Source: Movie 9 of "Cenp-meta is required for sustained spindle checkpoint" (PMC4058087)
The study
The authors film dividing neuroblasts in living third-instar Drosophila larval brains and ask what Cenp-meta, a kinesin-like motor related to vertebrate Cenp-E, does in mitosis and in the spindle assembly checkpoint, the mechanism that delays anaphase when kinetochores are not correctly attached to spindle microtubules.

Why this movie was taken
It belongs to a set following checkpoint proteins in wild-type and mutant cells. This cell is from a cenp-metaΔ null mutant, with no drug treatment mentioned. Left panel: GFP-Rod (green), which labels kinetochores and is used to time anaphase onset (when sister kinetochores begin to separate). Middle panel: RFP-BubR1 (red), a checkpoint protein that can bind to unattached or wrongly attached kinetochores. Right panel: merge. Spinning-disk confocal, maximum projections of seven 1-µm steps, at 21°C; one frame every 20 s for about 4.3 min (14 frames). No clock or scale bar is visible in the frames seen.

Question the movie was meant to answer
Where is the BubR1 signal relative to the Rod-labelled kinetochores, and how do both signals change over time in this mutant cell?

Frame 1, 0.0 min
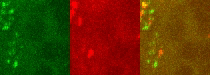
This is a dividing larval brain neuroblast lacking Cenp-meta, a Cenp-E-related kinesin that, from other work, helps chromosomes congress to and stay at the spindle equator. Normally, kinetochores capture spindle microtubules until each sister pair faces opposite poles. Rod, part of the RZZ complex, gathers on unattached kinetochores, recruits dynein and Mad1–Mad2, and is carried poleward along microtubules once attachments form. BubR1 also concentrates on unattached or low-tension kinetochores; in the cytoplasm it joins the mitotic checkpoint complex, which inhibits APC/C and so delays anaphase. The movie asks which kinetochores retain BubR1 without the motor, and whether that signal persists when sisters separate.

The cell is in mitosis, with Rod on many discrete kinetochores of unequal brightness, spread irregularly along one side of the field, partly cut off by its edge. BubR1 is more selective: it overlaps Rod strongly in the uppermost group, while a weaker patch next to that group and a strong one among the lower kinetochores lie beside, rather than on, Rod foci. The bright lowest Rod foci have little BubR1. Attachment or tension probably differs between chromosomes, although displacement between sequential exposures could contribute to the offsets. Some Rod foci might be separated sisters, but one frame cannot distinguish late prometaphase from early anaphase.

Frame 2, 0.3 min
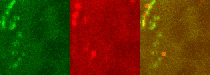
The kinetochores remain unevenly loaded with checkpoint proteins, and drift brings more of the upper group into view. What looked like separate Rod foci at the cut edge now appears as a nearly continuous elongated band, with BubR1 in about three discrete patches along it. Several kinetochores lying in a row explain this most simply. Rod carried poleward by dynein along kinetochore microtubules could also fill the gaps between them, but the group was partly hidden before, so redistribution of Rod is not established. The weaker BubR1 patch beside the band persists on the edge of a neighbouring Rod cluster.

The bright lowest Rod foci have dimmed, which fits Rod being stripped after microtubule capture, though they may have moved out of the imaged depth. The lower BubR1 patch stays strong and now coincides with a faint Rod focus, so the earlier offset probably came from Rod too dim to see or from movement between exposures. It is probably a kinetochore rich in BubR1 but poor in Rod, perhaps attached under low tension. No two sister sets are clearly moving apart, so anaphase onset is not established.

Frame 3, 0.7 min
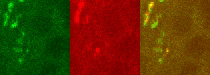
Checkpoint proteins remain unevenly distributed among the kinetochores, with no sign yet of sisters separating. The lower BubR1 focus coincides with a small, dim Rod focus that has sharpened slightly, which strengthens the reading of one kinetochore rich in BubR1 but poor in Rod. Its neighbours, which have as much or more Rod, show little BubR1. The pair moves together with the other lower kinetochores, so this is mostly a shared shift of the chromosomes or cell.

In the upper group, the Rod band has broken into two stretches, and BubR1 follows the same division: the two lower patches have merged into one stretch, separated by a shallow dip from the patch above. This matching favours several closely packed kinetochores over Rod streaming along a fibre. Next to it, Rod has become more concentrated in one cluster with a thin extension, and weak BubR1 lies along the extension rather than on the brightest Rod. This may reflect differing attachment states, though overlap in projection could also explain it.

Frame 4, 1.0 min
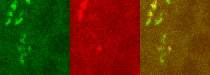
Individual kinetochores in the upper group are becoming easier to tell apart, and they differ in BubR1 loading. The lower Rod stretch has split into two foci: BubR1 stays on the upper one, while the focus at the chain's end, nearest the lower kinetochores, remains bright for Rod but has almost no BubR1. This strengthens the reading of several packed kinetochores rather than Rod streaming along one fibre. The neighbouring Rod cluster stays bright, and the weak BubR1 beside it has dimmed by about a third but is still detectable, so release is not shown; slight movement in depth would look the same.

In the lower group, the single BubR1 focus persists on its small Rod focus, so this kinetochore stably retains both proteins while its neighbours show mainly Rod. The Rod cluster beside the upper chain has moved slightly away from the lower kinetochores, but the lower Rod foci keep the same spacing among themselves. This is more likely chromosome movement before anaphase than sister separation.

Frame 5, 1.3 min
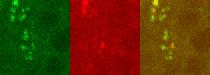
The kinetochores keep their unequal checkpoint loading, and sisters are not visibly separating. Upper and lower groups move by about the same amount in the same direction, and the gap between them changes little, so there is no sign of anaphase.

In the upper chain, BubR1 stays on the upper kinetochores and is again nearly absent from the one at the chain's end, nearest the lower group, which keeps a clear Rod focus. One BubR1-positive kinetochore in the chain has dimmed for Rod more than for BubR1, and the lower BubR1-positive kinetochore likewise has only faint Rod. The two proteins therefore seem to be controlled separately: dynein may strip Rod after microtubule capture while poor tension retains BubR1, though neither microtubules nor tension is visible here.

Beside the chain, small Rod foci are now sharper and weak BubR1 is clearer on one of them, so this kinetochore still holds some BubR1 and its earlier dimming was probably slight movement in depth.

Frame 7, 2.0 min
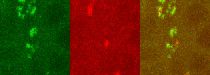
The kinetochores keep their unequal checkpoint loading, and Rod fluctuates on a kinetochore whose BubR1 stays steady. At the lower BubR1-positive kinetochore, Rod brightened at 1.7 min, overlapping BubR1 strongly, then fell to about a third 20 s later while BubR1 barely changed. Loss of focus would probably dim both, so intermittent dynein-driven removal of Rod as microtubules attach and detach is possible, though one such fluctuation in a dim focus is weak evidence.

In the upper group, BubR1 still marks the chain and spares a Rod focus at its end nearest the lower kinetochores. The weak BubR1 beside the chain has now dropped close to background while Rod there stays bright, perhaps because that kinetochore has gained attachment or tension, although depth changes could contribute. Between the groups, a BubR1-poor Rod cluster split into two foci and came back together, so the split was not lasting sister separation. The groups drift together with no sustained separation, so anaphase is still not evident.

At the lower edge, a Rod focus with BubR1 is entering view as the chromosomes drift. It may be a chromosome away from the others, or belong to a neighbouring cell.

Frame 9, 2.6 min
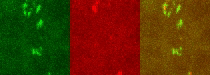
The sister kinetochores now appear to be separating: this is probably anaphase onset, at about 2.3 min. The Rod cluster below the upper group and the lower Rod cluster have moved steadily apart over two successive intervals, widening their gap by about 70%. Their spacing had stayed nearly constant from 0.7 to 2.0 min, and the change exceeds the shared drift, so these two clusters are probably the opposing sister sets.

The BubR1-rich, Rod-poor kinetochore lay between their levels, slightly to one side. As they parted, its BubR1 dropped by more than a third, then faded almost to background, while two faint Rod foci appeared near it at 2.3 min, perhaps its separating sisters. In the wild-type cell filmed for the same study, BubR1 on the central kinetochores also disappears as sisters part, so release at anaphase is the simplest reading. Late biorientation just beforehand or movement in depth are also possible.

BubR1 persists on the upper chain and the edge focus, so bleaching cannot explain that loss. If these kinetochores belong to this cell, they may be uncongressed chromosomes near the poles, and anaphase began despite their BubR1. A neighbouring cell remains possible.

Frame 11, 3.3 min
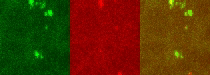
Anaphase is now well established, which supports onset at about 2.3 min. The two Rod-labelled sister sets kept moving apart in both intervals, to about one and a half times their gap at 2.6 min. Each set has become more compact and retains bright Rod but almost no BubR1, consistent with kinetochores converging as they are drawn poleward.

Between the sets, a faint kinetochore carrying weak Rod and weak BubR1 follows the upper set at a nearly constant distance. It is probably a lagging sister from the BubR1-rich chromosome, so that chromosome seems to have lost most of its BubR1 rather than all of it. Its partner cannot be identified confidently.

BubR1 persists strongly on the upper chain and the edge focus, about a minute after onset. The upper set is closing on the BubR1-poor Rod cluster beside the chain, but its distance to the BubR1-positive chain shrinks by less than 10%, and the lower set nears the edge focus only slightly. Uncongressed chromosomes beside the spindle poles remain plausible: in another mutant cell of the same study, a BubR1-bright kinetochore off the main group persists while sisters separate. The movements here are too small to confirm this, and neighbouring cells are not excluded.

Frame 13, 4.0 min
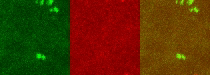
Late anaphase continues, with the sister sets still moving apart but more slowly than before 3.3 min. Their kinetochores probably have little distance left to travel, with spindle elongation perhaps contributing to the remaining movement. Both sets stay compact and bright for Rod, with no clear BubR1. Rod also stays on separating kinetochores in the wild-type cell filmed for the same study, so its presence here need not mean failed attachment.

The lagging kinetochore is now catching up with the upper set, its distance falling in both intervals, by about 40% in all. Its BubR1 is no longer distinguishable and its Rod nearly fades into background. This suggests late attachment and poleward movement with loss of checkpoint proteins, although movement in depth could also dim it.

The BubR1-rich upper chain and edge focus are leaving the field as the cell drifts. BubR1 was still clear on the edge focus at 3.6 min, with little Rod, and a BubR1 focus also shows at the cut edge of the Rod cluster beside the upper set in both frames. Their near disappearance therefore does not show BubR1 release. The edge focus lies beyond the lower set by at least half the gap between the sister sets, which leaves a neighbouring cell a real possibility for it.

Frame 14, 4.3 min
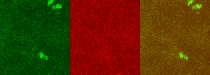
Anaphase is nearing its end: the sister sets gain only about 5% in separation over this interval, most of it from the upper set moving outward while the lower one almost holds its position along the spindle. Both sets remain compact and Rod-positive, with no BubR1 above background, so they have probably almost reached the poles. A very faint Rod focus still trails the upper set, about a third closer than before, which supports a late-moving sister joining it, though the signal is weak.

Beside the upper set, one Rod focus from the cluster next to the BubR1-rich chain remains in view without detectable BubR1. BubR1 lay at this cluster's cut edge 20 s earlier, so it may belong to a neighbour that has left the field, or may have been released. Only a trace of BubR1 remains at the lower edge. The movie therefore supports anaphase beginning while some nearby kinetochores carried BubR1, but not when those kinetochores released it, or whether all belonged to this cell.

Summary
Unattached or low-tension kinetochores gather checkpoint proteins that restrain APC/C. From other work, dynein strips Rod along attached microtubules, whereas BubR1 loss is more closely tied to tension. In this cenp-meta mutant neuroblast, from 0 to 2.0 min, Rod marked many kinetochores, but BubR1 was strong on only an upper chain and one Rod-poor kinetochore among the lower ones. A weaker BubR1 patch beside the chain faded by 1.7–2.0 min. From about 2.0 min, an edge focus also carried BubR1. Rod on the Rod-poor kinetochore fluctuated around 1.7–2.0 min while its BubR1 stayed steady.

Two Rod-positive sister sets began separating at about 2.3 min, as the kinetochore between them lost most of its BubR1. By 3.3 min the sets were compact and almost BubR1-free. A faint kinetochore lagged between them, then approached the upper set by 4.0 min. Separation slowed after 3.3 min. BubR1 stayed on the chain and edge focus until they drifted out of view. They may be uncongressed chromosomes left near the poles without the Cenp-E-related motor, or belong to neighbouring cells.

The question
The movie answers this partly. Before anaphase, BubR1 lies on or beside a subset of Rod-labelled kinetochores, and some of the brightest Rod lacks it (0–2.0 min). At anaphase, the sister sets keep Rod and carry almost no BubR1, and the intervening kinetochore loses most of its BubR1 (2.3–3.3 min). The chain and edge focus still carry BubR1 at 2.6 and 3.3 min, which suggests that anaphase began despite BubR1-positive kinetochores. In the study's wild-type film, BubR1 marks central kinetochores and all of it disappears as sisters part, while in another mutant cell a BubR1-bright kinetochore off the main group persists into anaphase, so persistence is the feature that differs. This movie cannot show when its BubR1-positive kinetochores released the protein, because they leave the field, or prove that all belonged to this cell. One cell of each kind cannot establish that loss of Cenp-meta is the cause.

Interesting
1. Rod and BubR1 vary independently: one kinetochore kept BubR1 with little Rod, while its neighbours showed the reverse. Microtubule capture and tension may be sensed separately, but the wild-type film also shows Rod extending to both sides of a BubR1-positive centre, so this need not be a mutant defect. The difference is fairly certain, its cause is not. Imaging labelled tubulin and inter-sister distance, with and without dynein inhibition, would test it.

2. The BubR1-rich kinetochore lost most of its signal near anaphase onset, and a probable sister then lagged before catching up. Wild-type kinetochores also lose BubR1 at this point, which favours release at anaphase, but late biorientation could still have triggered onset. Confidence is moderate, since its partner was not identified. Faster volumetric imaging with a centromere marker, and a block of APC/C activation, would separate these.

3. Within the upper chain, BubR1 mostly spared the Rod-positive kinetochore at the end nearest the lower kinetochores. Sisters of a mono-oriented chromosome could differ this way, but that is a guess. Labelling centromeres, poles and microtubules would pair the sisters and show their attachments.

